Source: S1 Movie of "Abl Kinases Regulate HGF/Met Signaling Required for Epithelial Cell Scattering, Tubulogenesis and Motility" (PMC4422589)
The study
The authors use cultured MDCK canine kidney epithelial cells and cancer cells to test what the Abl family kinases (Abl and Arg) do in the response to hepatocyte growth factor (HGF), the ligand of the Met receptor.

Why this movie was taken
It is the control, with HGF and no Abl inhibitor, for a matching movie with the inhibitor STI571. MDCK Tet-Off cells express a RhoA FRET biosensor, switched on by removing doxycycline. They were plated sparsely, serum-starved overnight and treated with 50 ng/ml HGF. Single panel: the FRET channel divided by the CFP channel, in pseudo-colour, reporting RhoA activity. No colour key is shown; warm colours (yellow, red) presumably mean a higher ratio than green or cyan. Black is masked, cell-free background. Images were taken every 45 s; 241 frames make about 3 h. Three baseline images were taken before HGF; whether they are included is not stated. No clock or scale bar.

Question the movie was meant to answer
Does RhoA activity in MDCK cell clusters change during HGF treatment, and if so, when and where?

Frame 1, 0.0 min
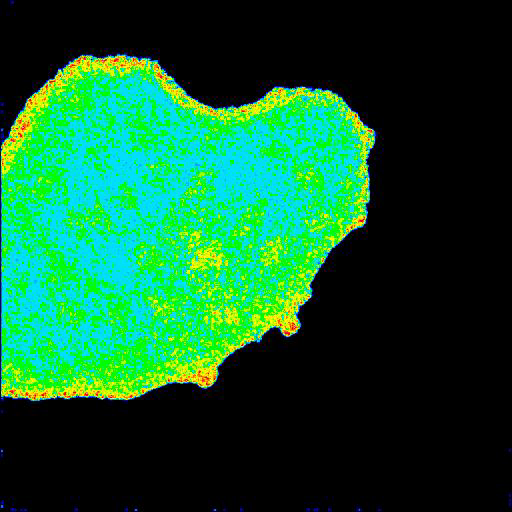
The system is a cohesive island of MDCK kidney epithelial cells, held together by cadherin junctions that are anchored to actin and myosin. RhoA is the switch that sets much of this tension: when GTP-bound, it activates ROCK, which raises myosin II contractility, and formins, which build actin filaments. HGF binding to Met is known to make such islands spread, loosen their junctions and scatter, and Abl kinases may link Met to RhoA. The biosensor's FRET/CFP ratio reports where RhoA is active, so this control run asks whether and where HGF changes it.

At this point the cells are still a compact, starved island, either just before HGF or in its first moments. RhoA activity is low to moderate through the interior, with a few patches slightly higher, and individual junctions cannot be picked out. It is higher in a narrow band along the free margin, and highest in small rounded protrusions along one flank. That fits RhoA acting at the cortex of free edges, where cells probably combine contractile actin bundles with small protrusions or blebs. Ratios are less reliable where cells are thin and dim, so part of the rim may be an edge effect, and later change will be more telling than this baseline pattern.

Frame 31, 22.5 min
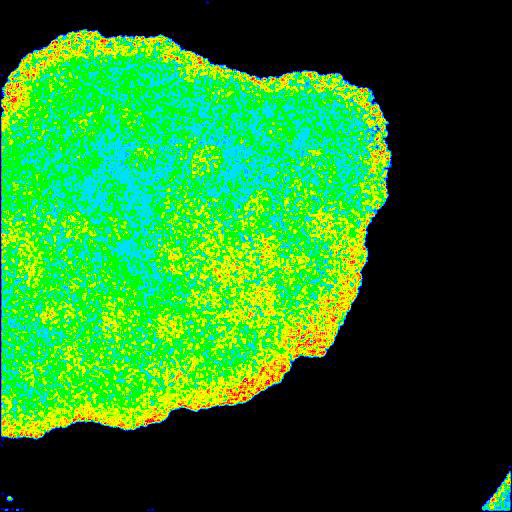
The island has begun to spread as a single sheet, as expected of early HGF signalling, in which Met drives Rac- and Arp2/3-dependent lamellipodia. The flank with the small protrusions moves first: within about 4 min the cells fill the hollow between them, then advance more slowly, and the opposite margin moves out and its notch becomes shallower. Those protrusions therefore look more like nascent lamellipodia than the blebs I suggested.

RhoA activity stays high at the moving edge, and its band widens from a thin rim into a broad zone, strongest on the flank that spread first. Active RhoA also accompanies protrusion in other migrating cells, where it may drive formins, with ROCK-myosin tension just behind. Edge thinning could inflate this ratio, but it explains less well the interior rise, clearest after about 11 min, as rounded patches, perhaps one per cell. Gradual CFP bleaching could contribute there. No cell has detached, so junctions are holding.

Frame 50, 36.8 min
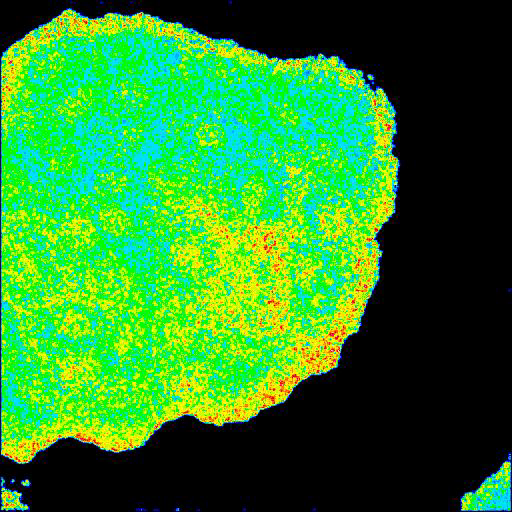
The island keeps spreading at a fairly steady pace, and cells behind the edge now move too: a small ring-shaped patch of RhoA activity, probably marking one cell body, shifts toward the nearest margin about as far as that margin advances. Because opposite margins move apart, this is not simple drift. Intact junctions probably let leading cells pull followers outward. The lower margin becomes more scalloped, suggesting that individual cells or small groups drive separate lamellipodia, and neighbouring cells also extend into the open space.

RhoA remains active along the rim without clearly rising further there. The clearer gain is inside, behind the first-spreading flank, where a persistent high zone forms between the rounded patches rather than by their merging. Each patch, probably a nucleus, sits in a ring of lower activity, so the zone marks the outer, probably flatter parts of several follower cells, where they meet. A front cell with a broad low ring separates it from the rim. The opposite half stays low, so uniform bleaching cannot explain this pattern, although flatness might raise the ratio. My guess is that RhoA-ROCK contractility is building in these followers. In other HGF-treated MDCK islands, tension between cells stays low while traction on the substrate is unchanged (PMC5379206), so it may load substrate adhesions more than junctions. No cell has separated.

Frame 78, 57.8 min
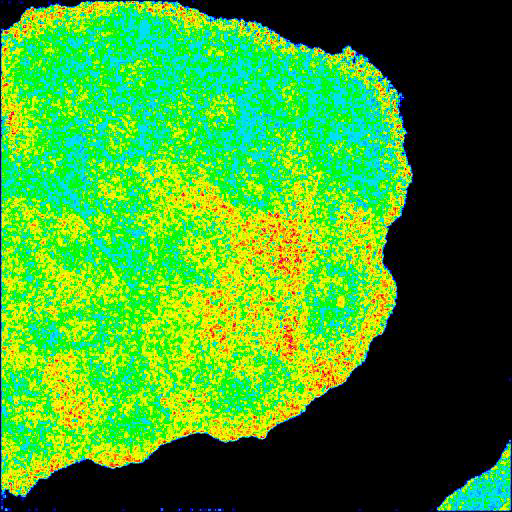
The island is still spreading as one connected sheet, while RhoA activity becomes more concentrated in groups of follower cells. The high zone behind the first-spreading flank intensifies gradually and extends toward the island centre. A second, smaller focus strengthens behind the lower margin from about 47 min. The opposite half stays low even as its margin advances and its interior patches move outward, so high interior RhoA is not required for spreading there.

One leading cell keeps RhoA low around its body but high at its front, with strongly active followers behind it. This gradient may reflect local Rac-RhoA antagonism, or followers resisting the pull through ROCK-myosin tension, although uneven thickness could contribute. Along this flank, RhoA at the rim does not keep rising; its stepped outline smooths as cells fill the recesses. On the adjoining side, a notch deepens because the cells beside it advance faster, which could mark a lagging or tethered contact. No cell visibly separates, so junctions probably still transmit the pull.

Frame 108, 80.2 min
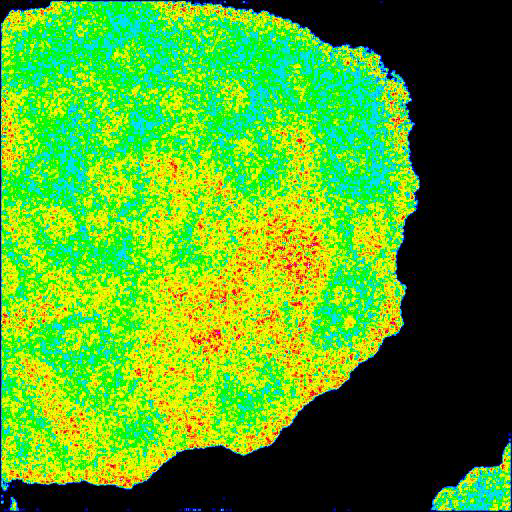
RhoA activity is now spreading through the follower cells rather than simply intensifying where it began. The high zone behind the first-spreading flank broadens toward the lower margin and, by about 73-76 min, joins a patch there that had been gaining activity since about 61 min. It also reaches weakly toward the low half. Because it grows outward from existing high cells, my guess is that tension passes through junctions and activates RhoA in neighbours, though changing cell thickness could contribute.

Activity still differs between adjacent cells: the leading cell and another near the lower margin stay low beside strongly active neighbours, which argues against uniform bleaching. Meanwhile the first-spreading flank has slowed and its rim RhoA has not risen, whereas the lower margin still advances in lobes. The notch on the adjoining side partly fills, so the lag I suggested was temporary. The neighbouring island now sends out lobed protrusions with RhoA-active edges. No cell separates from the main island, so its junctions probably still hold.

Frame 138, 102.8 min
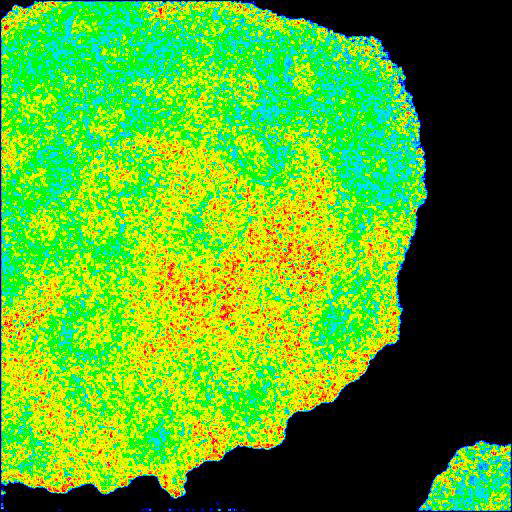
The island now spreads unevenly: RhoA activity behind the first-spreading flank has reached a plateau, while the lower margin breaks into separate protrusions. The original focus holds its level, and the high zone extends from it toward the island centre, where activity climbs gradually. Activity is therefore still being added in followers deeper in the island rather than taken from the first ones, perhaps as more cells flatten or come under load.

The lower margin scallops from about 87 min, and by the end one lobe has become a narrow, RhoA-active projection. Cells there are probably driving local Rac-dependent protrusions, with RhoA stabilising actin or pulling back the regions between them. Beside the leading cell the edge has almost stalled despite strongly active followers. Along the margin of the low half, the RhoA-active rim thins and weakens while the edge still creeps outward, so sustained high rim RhoA is not needed there. The neighbouring island advances with a mostly low interior. No cell visibly separates.

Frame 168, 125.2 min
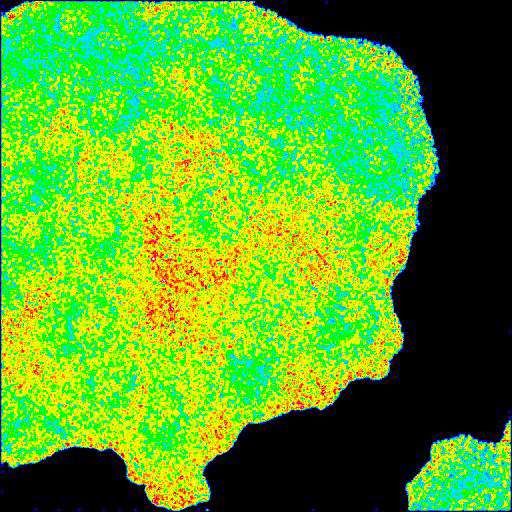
The island has moved from spreading everywhere to advancing in some places and retracting in others. The narrow projection on the lower margin widens after about 110 min into a broad, necked lobe, RhoA-active at its tip, while the margin on both sides pulls back, clearest after 114 min. Beside the lobe, a low-RhoA patch, probably a cell body, moves inward with the retreating edge, so whole cells are being drawn back. ROCK-myosin tension is a possible cause, but RhoA activity falls at the retracting edge, which fits lost protrusive drive or weakened adhesion at least as well. The low cell behind the lobe barely moves, so the lobe may be lamella extending ahead of it.

RhoA activity in the followers shifts deeper: the focus behind the first-spreading flank fades while one nearer the centre strengthens. The interior average changes little, so activity now redistributes more than it accumulates. The leading cell's edge, previously almost stalled, now forms a lobe beside a deepening notch. The low half still creeps outward. No cell visibly separates, so junctions probably still connect these opposing movements.

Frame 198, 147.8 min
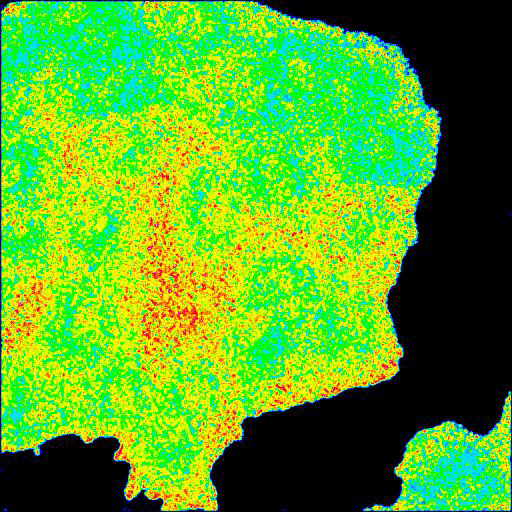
The island's margins now diverge further, some straightening as others protrude. Along the lower edge of the first-spreading flank, cells smooth two lobes into a nearly straight, RhoA-active border by 147.8 min. That fits ROCK-myosin pulling along a shared actin bundle, although filling of the recess also contributes. The necked lobe lengthens beyond the field; after about 140 min one side turns ragged, leaving pointed RhoA-active tips, probably attached remnants of local withdrawal. Its low-RhoA patch shifts modestly outward, so the cell body may now be following the lamella.

In the followers, RhoA activity fades in the arm toward the first-spreading flank and consolidates in a central column that runs between cell bodies, again favouring redistribution. The low cell behind the straightened edge moves inward and toward that flank, so neighbours are rearranging. The low half's rim becomes uneven and bulges locally despite little RhoA. The neighbouring island covers over a third more of the visible area while its interior RhoA stays low and nearly level, so spreading during HGF treatment does not require an interior rise. No cell visibly separates.

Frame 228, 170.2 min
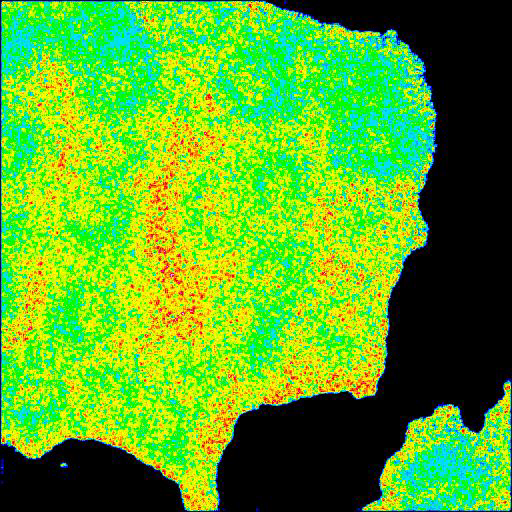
Retraction now dominates around the lobe and the neighbouring corner, while cells elsewhere still protrude. Along the ragged side of the necked lobe, cells withdraw their pointed tips by about 155 min and the border becomes a smooth concave arc. That supports reading the tips as attached remnants that then let go. The lobe narrows to a strand by about 160 min, and the thin part reaching beyond the field then holds its width. The low-RhoA patch does not clearly follow, so my suggestion of an advancing cell body now looks weak. Farther along the lower margin, the edge that retracted earlier creeps outward again.

Cells at the corner above the straightened edge pull back sideways, erasing the notch next to it. RhoA activity stays high there and its band deepens, consistent with ROCK-myosin tension, although bunching could thicken these cells. Just above, a small lobe still advances.

In the followers, the central column persists but its lower focus thins after about 155 min, while patches nearer the flank and in the opposite arm gain activity: redistribution again. The neighbouring island extends lobes around a deepening notch. No cell visibly separates.

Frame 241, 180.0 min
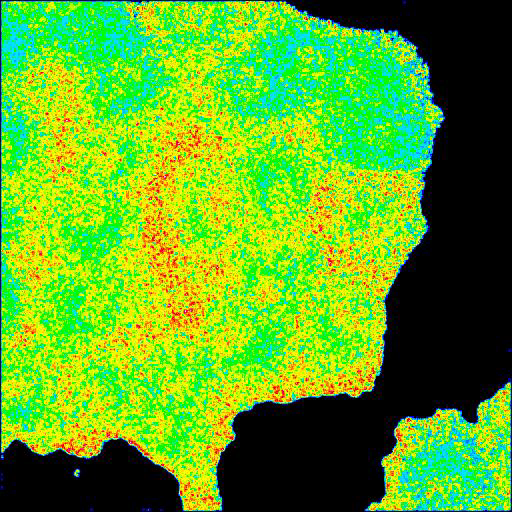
The lower margin switches more clearly from retraction to protrusion. Where cells had left a smooth concave arc, a new lobe begins bulging around 172 min and grows quickly until about 178 min, after which its tip slips back slightly. RhoA activity rises in it as it emerges and extends into the cell behind, so RhoA accompanies this protrusion from the start, as in other migrating cells; local thinning could add to the ratio. Beside it, the older margin pulls back, perhaps because the two compete for actin or tension.

Contraction eases elsewhere: the corner above the straightened edge barely retracts, and the thin strand keeps both its width and its RhoA activity. The edge of the low half is nearly still apart from one small new lobe, and its low-RhoA region meets active neighbours at a sharp border, probably a cell boundary. The central column persists.

After about 3 h, RhoA activity has risen in this island mainly in followers and at selected margins, not uniformly. The cells spread and rearrange, but no cell visibly separates, so full scattering is not seen.

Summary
MDCK cells form a cohesive island in which RhoA can drive both ROCK-myosin contraction and formin-based actin assembly, while HGF-Met signalling is known to promote Rac-driven protrusion. At 0 min the island was compact, with low to moderate interior RhoA activity and a higher rim. By 22.5 min it was spreading as one sheet, its RhoA-active margin broadening along the first-spreading flank. From about 11 min interior activity rose. Between 36.8 and 80 min it built a broad zone of follower cells, strongest where their outer parts meet between cell bodies, and by about 103 min it was nearing a plateau. Activity then mainly redistributed, settling into a central column by 147.8 min. Margins also diverged: from about 110 min one lobe extended while neighbouring edges retracted with falling RhoA, one border straightened by 147.8 min, and a new RhoA-active lobe grew from about 172 min. Junctions probably transmitted pulling forces, since followers moved with leaders and no cell visibly separated. Tension was not measured, and in other HGF-treated MDCK islands tension between cells stays low (PMC5379206), so ROCK-myosin pulling remains an inference.

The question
Yes for when and where, only partly for why. RhoA activity rises in the main island during the HGF recording. Compare 0 and 36.8 min for the early interior rise, 102.8 min for the broad high zone, and 147.8 and 180 min for redistribution. The margin is active from the start; its band broadens early on one flank, then changes locally. The low half stays low for over an hour, then rises modestly inside, leaving its outer corner low; the neighbouring island's interior remains comparatively low. In the companion recordings, a second HGF island also gains interior activity while its rim falls, whereas islands with STI571 or GNF2 show no comparable interior rise. That supports an Abl contribution, but these are single islands on uncalibrated scales, the STI571 island starts much lower, and the GNF2 recording drops abruptly near 24 min. Regional differences argue against uniform bleaching alone, but cell thickness could contribute. Without an HGF-free control or a marked HGF addition, the recordings cannot show that HGF caused the rise.

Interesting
1. RhoA activity meets a sharp boundary beside the low half, visible from about 64 min and clearest at 147.8 and 180 min. Adjacent cells may differ in Met signalling or RhoA regulators, or in biosensor expression. Confidence: high for the boundary, low for its cause. Test with a junction marker, Met staining and a non-responsive biosensor.

2. The low half keeps advancing although its rim activity weakens by 102.8 min, and the neighbouring island spreads with a mostly low interior. The STI571 island also spreads, by over a third in the field, with little interior change but an active rim. A strong interior RhoA rise may be dispensable for spreading. Confidence: moderate, because thin edges are unreliable. Test with Rac/RhoA dual imaging and local optogenetic RhoA inhibition.

3. High activity shifts among follower cells, reaching a central column between cell bodies by 147.8 min. Mechanical load might relay RhoA activation, although moving cells could carry activity there and flat regions could raise the ratio. Confidence: moderate for the shift, low for the relay. Test with a non-responsive biosensor, cell tracking, traction force microscopy, and junction laser cuts or alpha-catenin depletion.

